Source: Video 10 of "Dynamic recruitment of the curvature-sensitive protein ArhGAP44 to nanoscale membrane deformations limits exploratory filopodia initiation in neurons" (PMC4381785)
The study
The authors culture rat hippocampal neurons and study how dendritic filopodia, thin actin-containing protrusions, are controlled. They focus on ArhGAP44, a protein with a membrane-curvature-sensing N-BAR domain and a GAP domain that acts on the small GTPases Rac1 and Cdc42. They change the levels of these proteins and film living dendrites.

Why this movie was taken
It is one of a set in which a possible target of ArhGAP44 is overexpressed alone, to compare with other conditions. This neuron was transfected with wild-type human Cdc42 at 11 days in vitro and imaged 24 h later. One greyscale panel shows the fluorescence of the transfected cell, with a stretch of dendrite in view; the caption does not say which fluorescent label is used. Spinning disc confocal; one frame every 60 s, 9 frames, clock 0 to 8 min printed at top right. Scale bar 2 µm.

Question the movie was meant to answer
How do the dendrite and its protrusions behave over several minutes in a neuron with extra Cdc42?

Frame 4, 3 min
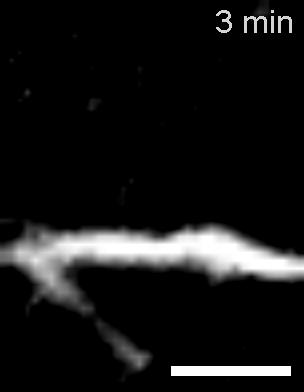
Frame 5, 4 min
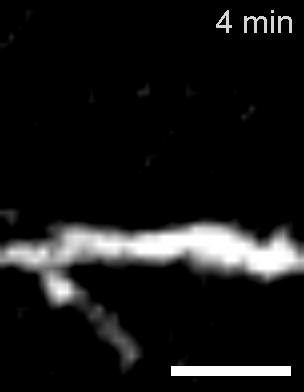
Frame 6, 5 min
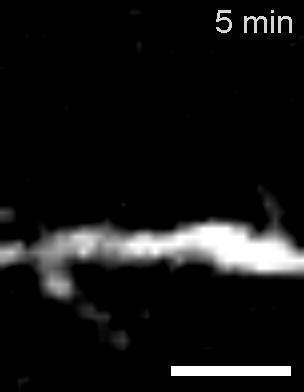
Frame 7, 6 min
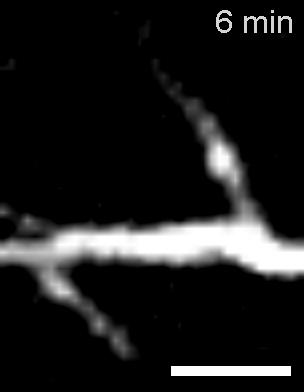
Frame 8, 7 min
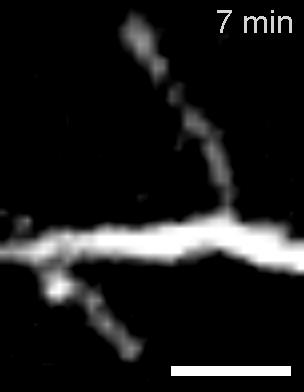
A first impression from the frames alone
Possible micrometre-scale filopodium burst within one minute, after a slow start. A thin, dim process about 0.8 µm long at 5 min is replaced by one reaching about 3 µm at 6 min. The older filopodium never gains more than about 0.4 µm in a minute. The jump is much larger than the brightening of the shaft. If it is all tip growth, extension is abrupt and not steady, as if an elongator such as a formin were engaged after a branched-actin phase; extra Cdc42 could favour this, but that is a guess. The alternative is that a process already standing above or below the focal plane dropped into it.

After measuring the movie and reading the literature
Filopodium looks 2.4 micrometres longer within one minute
In one neuron with extra Cdc42, one thin protrusion looks about 2.4 micrometres longer from one minute to the next, but the first frame is out of focus or dim, the source paper already pictures the event, and the speed is ordinary if it is growth.

The tests that would settle this, z-stacks, faster frames and marker-only controls, do not exist in the data. What follows concerns one filopodium, in one interval, of one cell.

Dendritic filopodia are thin actin-filled probes. The first reader saw one leap from under 1 µm to about 3 µm in a minute in a neuron with extra Cdc42. That change in visible length is real: its extent goes from 0.69 to 3.09 µm between 5 and 6 min, at thresholds 5 and 15 alike, and then on to about 4.3 µm.

Whether it is growth is uncertain, because 5 min is the worst frame. The shaft dims and the older filopodium loses 4.4-fold of its distal signal. At threshold 40 the older filopodium itself seems to leap 1.63 µm over the same minute, which is only fading and recovery. At low thresholds it gains about 0.25 µm, so fading of that size does not account for the new one's 2.4 µm. If the new filopodium had faded by the older one's median amount, 2.5 µm should still have shown; 0.78 µm did. Under the harshest local fading none would. Its base also appears to move 0.5 µm. I put real growth, exaggerated by focus, at about 55%, and a process already standing out of plane at about 33%.

A slow start followed by a burst is not established. There is one faint point before the jump and none within it, and threshold choice moves the largest step to 7-8 min. The mechanism, formin after branched actin, is untested: no such marker was filmed.

Video 9, the other Cdc42 cell, gains 1.3 µm in a minute. Videos 1, 5 and 7 show at most 0.25, 0.33 and 0.43 µm at threshold 40, but one cell each is no comparison, and a higher threshold fakes a 1.5 µm step in Video 1.

The paper already prints the event: Figure 2-figure supplement 5D, Cdc42 row 2, is this movie at 5-8 min, mirrored. Its supplement 1 shows a protrusion rising about 1.4 µm, by eye, in 20-30 s, and supplement 2 shows steps of about a micrometre per minute. A review lists about 2.5 µm/min for hippocampal dendritic filopodia, and active Cdc42 is reported to raise filopodial motility. The paper finds that Cdc42 barely changes protrusion kinetics. So the leap, if growth, is an ordinary rate already depicted. Nothing is left as a new finding.

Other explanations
1) Most of the length already stood out of the plane at 5 min: about 33%. For: frame-wide fading at 5 min, base shift, strong bending by 8 min; the harshest local fading (older filopodium's tip, to zero) would hide all of it. Against: no continuous process in brighter earlier frames; four of five fading rules predict more visible than is seen.
2) The 5 min stub and the 6 min filopodium are different protrusions 0.5 µm apart: about 9%. For: base shift. Against: same lean. It would still be a fast extension.
3) Abrupt branched-actin to formin switch favoured by Cdc42: about 2%. No actin, formin or Arp2/3 signal, no controls, one interval. Untested, not excluded.
4) Noise, duplicated frame or display artefact alone: about 1%. It persists three frames and no frames repeat.

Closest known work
PMC4381785 (source, opened): prints the same event as stills; no speed analysis in what I read.
PMC5476769 (review, opened): nearest on rate. Its table lists Dailey and Smith 1996, rat hippocampal filopodia, ~2.5 µm/min extension; no added Cdc42. Original not opened.
PMC3049770 (opened): nearest on Cdc42. Constitutively active palmitoylated Cdc42 filopodia move at 0.41 against 0.23 µm/min for GFP; differs in construct, age and averaging.
PMC9998662 (opened): 5 s imaging of cortical dendritic filopodia, EVL required as elongator, cites formin work; no Cdc42 overexpression in passages read.
PMC7544189 (opened): 5 s z-stacks, cells with lost focal plane excluded, the control missing here.
PMC2700375 (recalled id for Hotulainen 2009, not available).
Left as new: nothing shown; only the untested idea of Cdc42-specific bursts.

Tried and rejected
Path length at four thresholds: unstable where the process breaks into beads. My first older-filopodium measurement was truncated and was replaced. Five fading rules: four predict 1.1-2.5 µm of visible rows at 5 min, one predicts none, so defocus is disfavoured, not excluded. Duplicates and lateral drift checked, neither explains it. Video 1 at threshold 80 fakes steps of about 1.5 µm in a stable filopodium. Video 6 could not be opened (limit).

